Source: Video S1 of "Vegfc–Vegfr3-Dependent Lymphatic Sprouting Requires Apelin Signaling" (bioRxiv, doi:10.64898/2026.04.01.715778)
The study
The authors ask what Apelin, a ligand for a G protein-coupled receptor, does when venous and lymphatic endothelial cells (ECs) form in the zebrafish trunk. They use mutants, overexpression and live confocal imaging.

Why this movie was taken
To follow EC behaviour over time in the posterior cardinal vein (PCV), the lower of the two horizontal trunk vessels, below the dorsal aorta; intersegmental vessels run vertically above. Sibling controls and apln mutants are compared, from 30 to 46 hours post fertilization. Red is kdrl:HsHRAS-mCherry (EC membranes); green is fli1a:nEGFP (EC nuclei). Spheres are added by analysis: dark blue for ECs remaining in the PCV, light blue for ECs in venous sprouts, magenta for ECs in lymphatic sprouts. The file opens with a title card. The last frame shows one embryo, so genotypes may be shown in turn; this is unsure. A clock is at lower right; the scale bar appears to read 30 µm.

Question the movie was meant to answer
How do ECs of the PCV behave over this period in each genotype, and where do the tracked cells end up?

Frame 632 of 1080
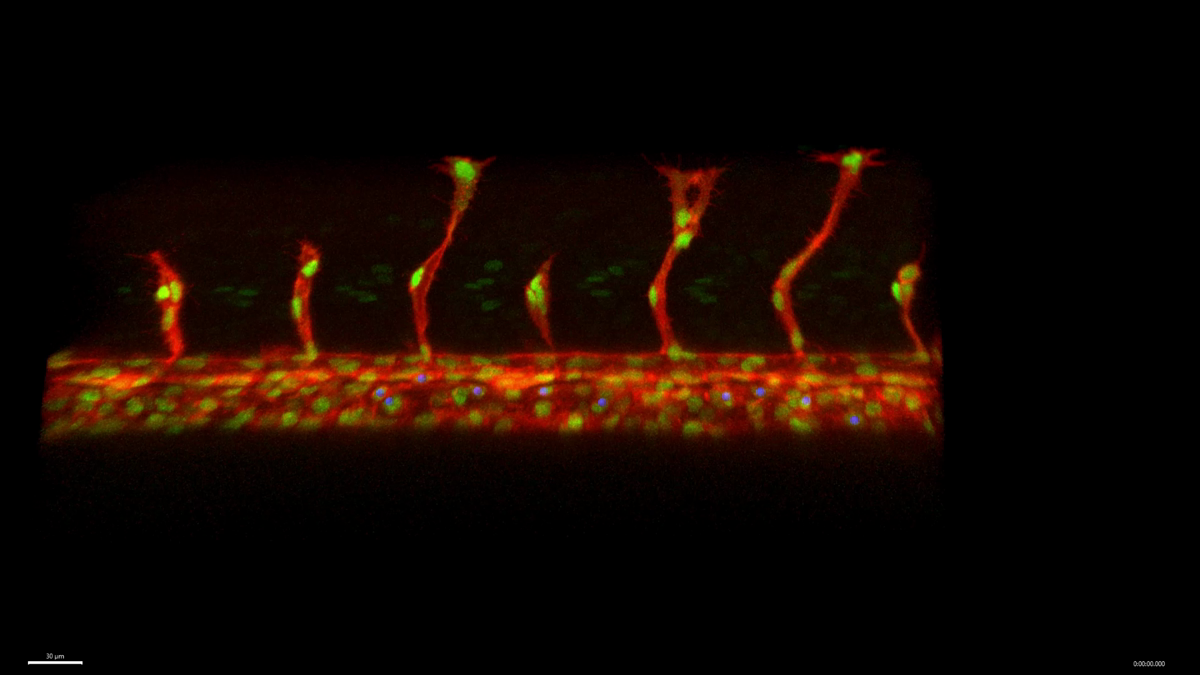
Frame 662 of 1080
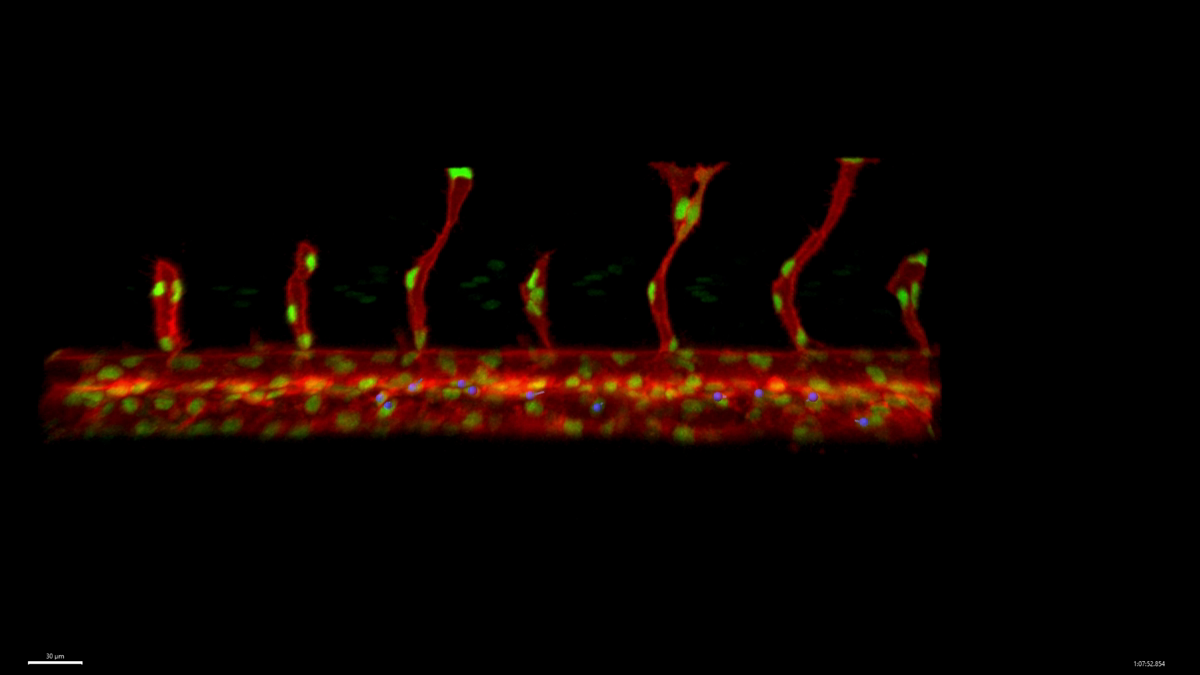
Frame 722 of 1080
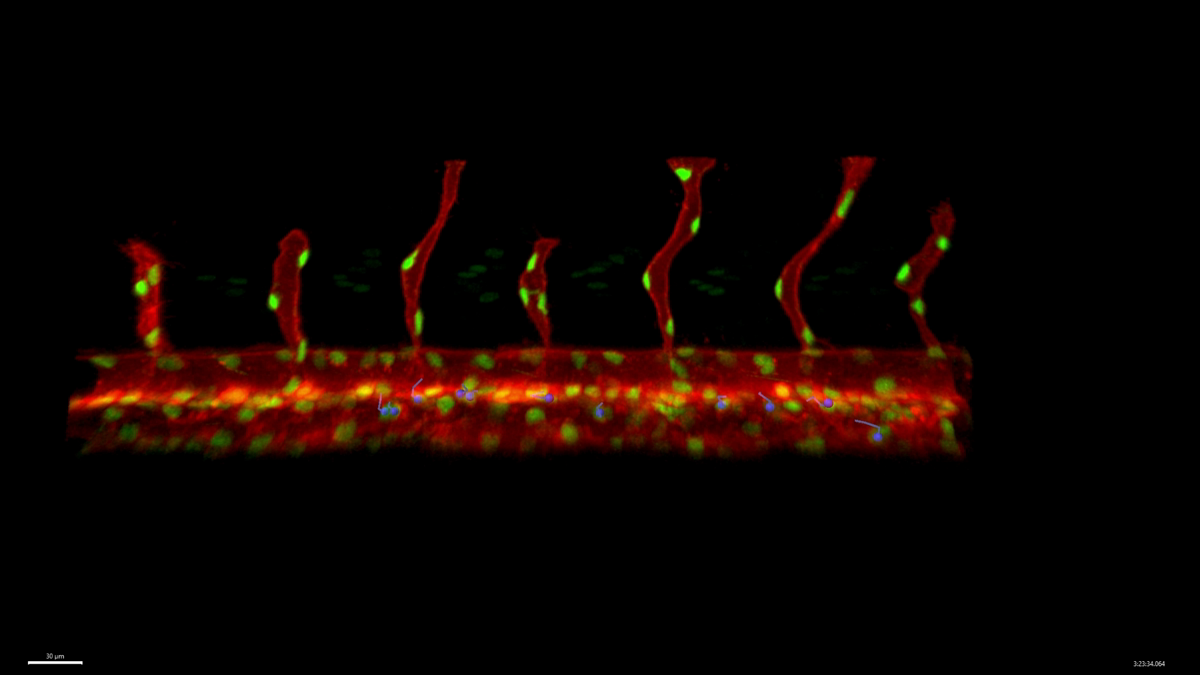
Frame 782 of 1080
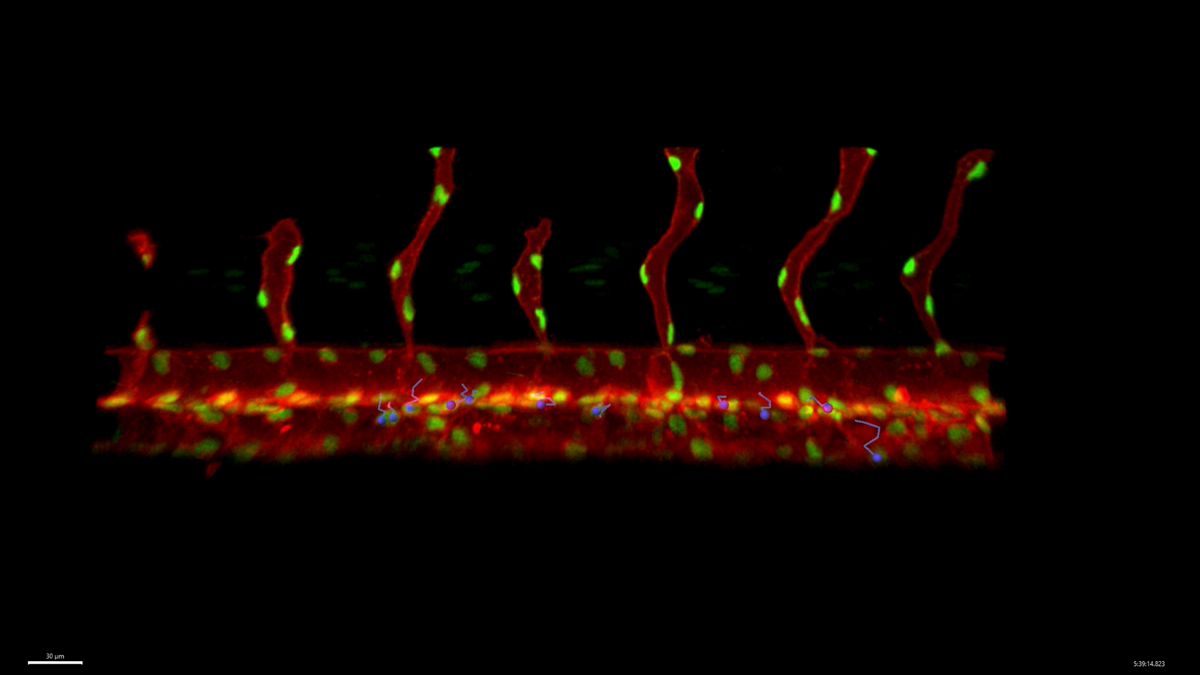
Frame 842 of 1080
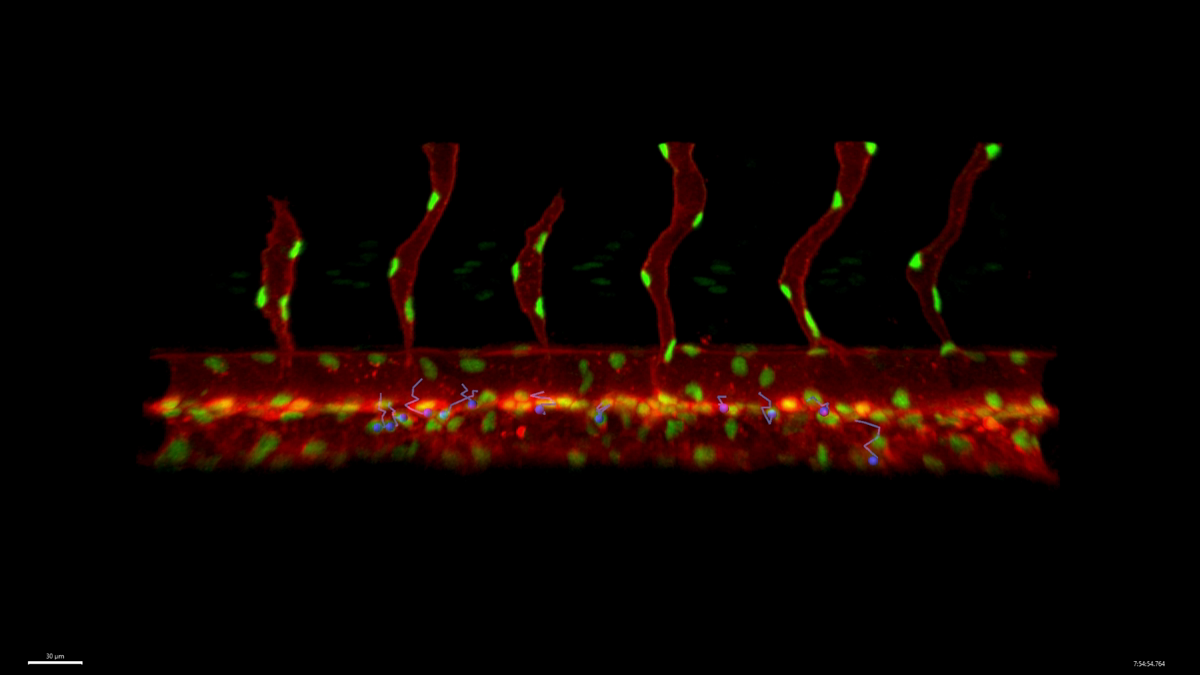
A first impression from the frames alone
PCV exit fails even next to vessels that were tall from the start. Seen: three intersegmental vessels are already tall at 0:00 and most others catch up by 42–44 hpf, yet all tracked PCV cells stay in the vein to 15:49 and no trunk-wise lymphatic process appears. Two form in the first embryo by 14:41. Inference: lack of a nearby arterial partner is not a sufficient explanation, so Apelin may be needed separately in venous sprouting. Low flow, general delay and the authors' choice of tracked cells remain alternatives.

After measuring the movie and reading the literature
Vein cells stay put despite tall neighbouring vessels
In one zebrafish embryo lacking the signal Apelin, the followed vein cells stayed in the vein beside two vessels that were tall from the start (no cell was followed beside the third), but cells beside some tall vessels in the control also stayed, so this illustrates a defect the authors already report and does not test its cause.

The claim needs three tests that this movie cannot give: sprouting against local vessel height in many mutants, loss of the receptor in vein cells alone, and imaging past 46 hpf.

In the zebrafish trunk a second wave of sprouts leaves the posterior cardinal vein (PCV) from about 30-36 hpf. Some join arterial intersegmental vessels (ISVs); others give lymphatic cells. Apelin mutants also have short ISVs, so the vein might fail only because its arterial partner is missing. The first reader saw three ISVs that were tall from the start, yet no tracked cell left the vein.

The heights are real: 3 of 7 mutant ISVs stood 175-191 px above the aorta at 0:00, the other four 91-104 px. None of the 10 tracked cells left, against 4 of about 12 in the sibling. Independent of the tracks, segmentation finds two lymphatic processes above the sibling's aorta and none above the mutant's.

The wider claim is weaker. Tracked cells lie beside ISV3 and ISV6, but none within 51 px of ISV5, so it holds for 2 of 3 tall vessels. At ISV5 an untracked red ridge and long nucleus cross the aortic flank from 5:39. An ISV root can look the same, and the nucleus seems to go down, so I do not count it as an exit. More important, tracked sibling cells near a tall ISV also stayed in the vein, and a control in Video S2 shows no myoseptum process in view. At the paper's rates, three segments without a lymphatic sprout would occur in about one wild-type case in five (rates).

What is seen is non-exit in one mutant. That short ISVs are not the whole reason is inferred, mainly from the source paper, which reports failed initiation, counts it in 22 mutants, shows ISVs over a vein with few connections, and places Apelin at exit from the PCV. Neural Apelin improves ISV height in these mutants but gives a thoracic duct in only 22.2% of 9 larvae, about the mutant level. Vascular Apelin helps both, so it does not separate them. That PCV sprouting can fail with ISVs present is known from ccbe1 morphants.

Only the segment-by-segment comparison is unreported, and one embryo cannot test it. I score it low.

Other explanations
1. The chosen cells mislead at some segments (about 30%). For: no track near ISV5 (51 px or more) or ISV7 (46 px or more). Against: 0 untracked processes above the DA in the mutant, where the same segmentation finds 2 in the sibling.
2. A brief or untracked venous contact at ISV5 (about 20%). For: ridge and long nucleus from 5:39; transient three-way connections are usual; 21.6% of mutant segments have venous sprouts. Against: an ISV root gives a like signal and the nucleus appears to descend.
3. Delay as the main cause (about 15%). For: four ISVs are late. Against: at 120 hpf vISVs are 6.9% and most mutants lack a thoracic duct.
4. Ordinary segment-to-segment chance for the three tall segments alone (about 20%). For: 0.21 chance in WT for lymphatic sprouts, and sibling cells near tall ISV5 also stay. Against: the mutant mean is low in 22 embryos.
5. Low flow: cannot tell. Tricaine from 31 hpf shifts ISVs towards arterial; no flow data for this movie.
6. Artefact: unlikely. Clocks match and no time point is missing; drift changes which segments are in view.

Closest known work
Nearest: the source preprint (opened): same movie, same defect, same inference on PCV exit. Left as new: only sorting segments by ISV height, which this movie cannot test.
PMC11225789 (passages opened): same apln mu267 allele; neural Apelin restores DLAV and ISV height, vascular Apelin restores height partly but not DLAV. In the passages returned, no lymphatic readout.
PMC7567607 (passages opened): apln mutants have poor ISV outgrowth and no DLAV; in mosaics Apelin-deficient ECs stay in the DA. Artery, not PCV.
PMC6737902 (passages opened): ccbe1 morphants lack secondary sprouts though primary ISVs are present, so the class is known; different pathway.
PMC8205915, PMC7904002, PMC10900589, PMC9042226 (not opened; abstracts only): other factors in secondary sprouting or later LEC migration. Bussmann 2010 seen only in a reference list.

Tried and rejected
Red ridge on the DA flank as a sprout detector: finds labelled sprouts (68-124) but also ISV roots (16-54), so undecided at mutant ISV5. Following the ISV5 nucleus: merges with neighbours at 2:15 and 5:39, so direction is only suggestive. Mutant sphere colours as fate: blend with red and green. Video S2 as a repeat: no mutants. Height against sprouting within this embryo: no variance in outcome. My first draft called neural and vascular rescue 'opposite'; vascular Apelin also improves ISV height, so withdrawn. One script failed and was rerun.

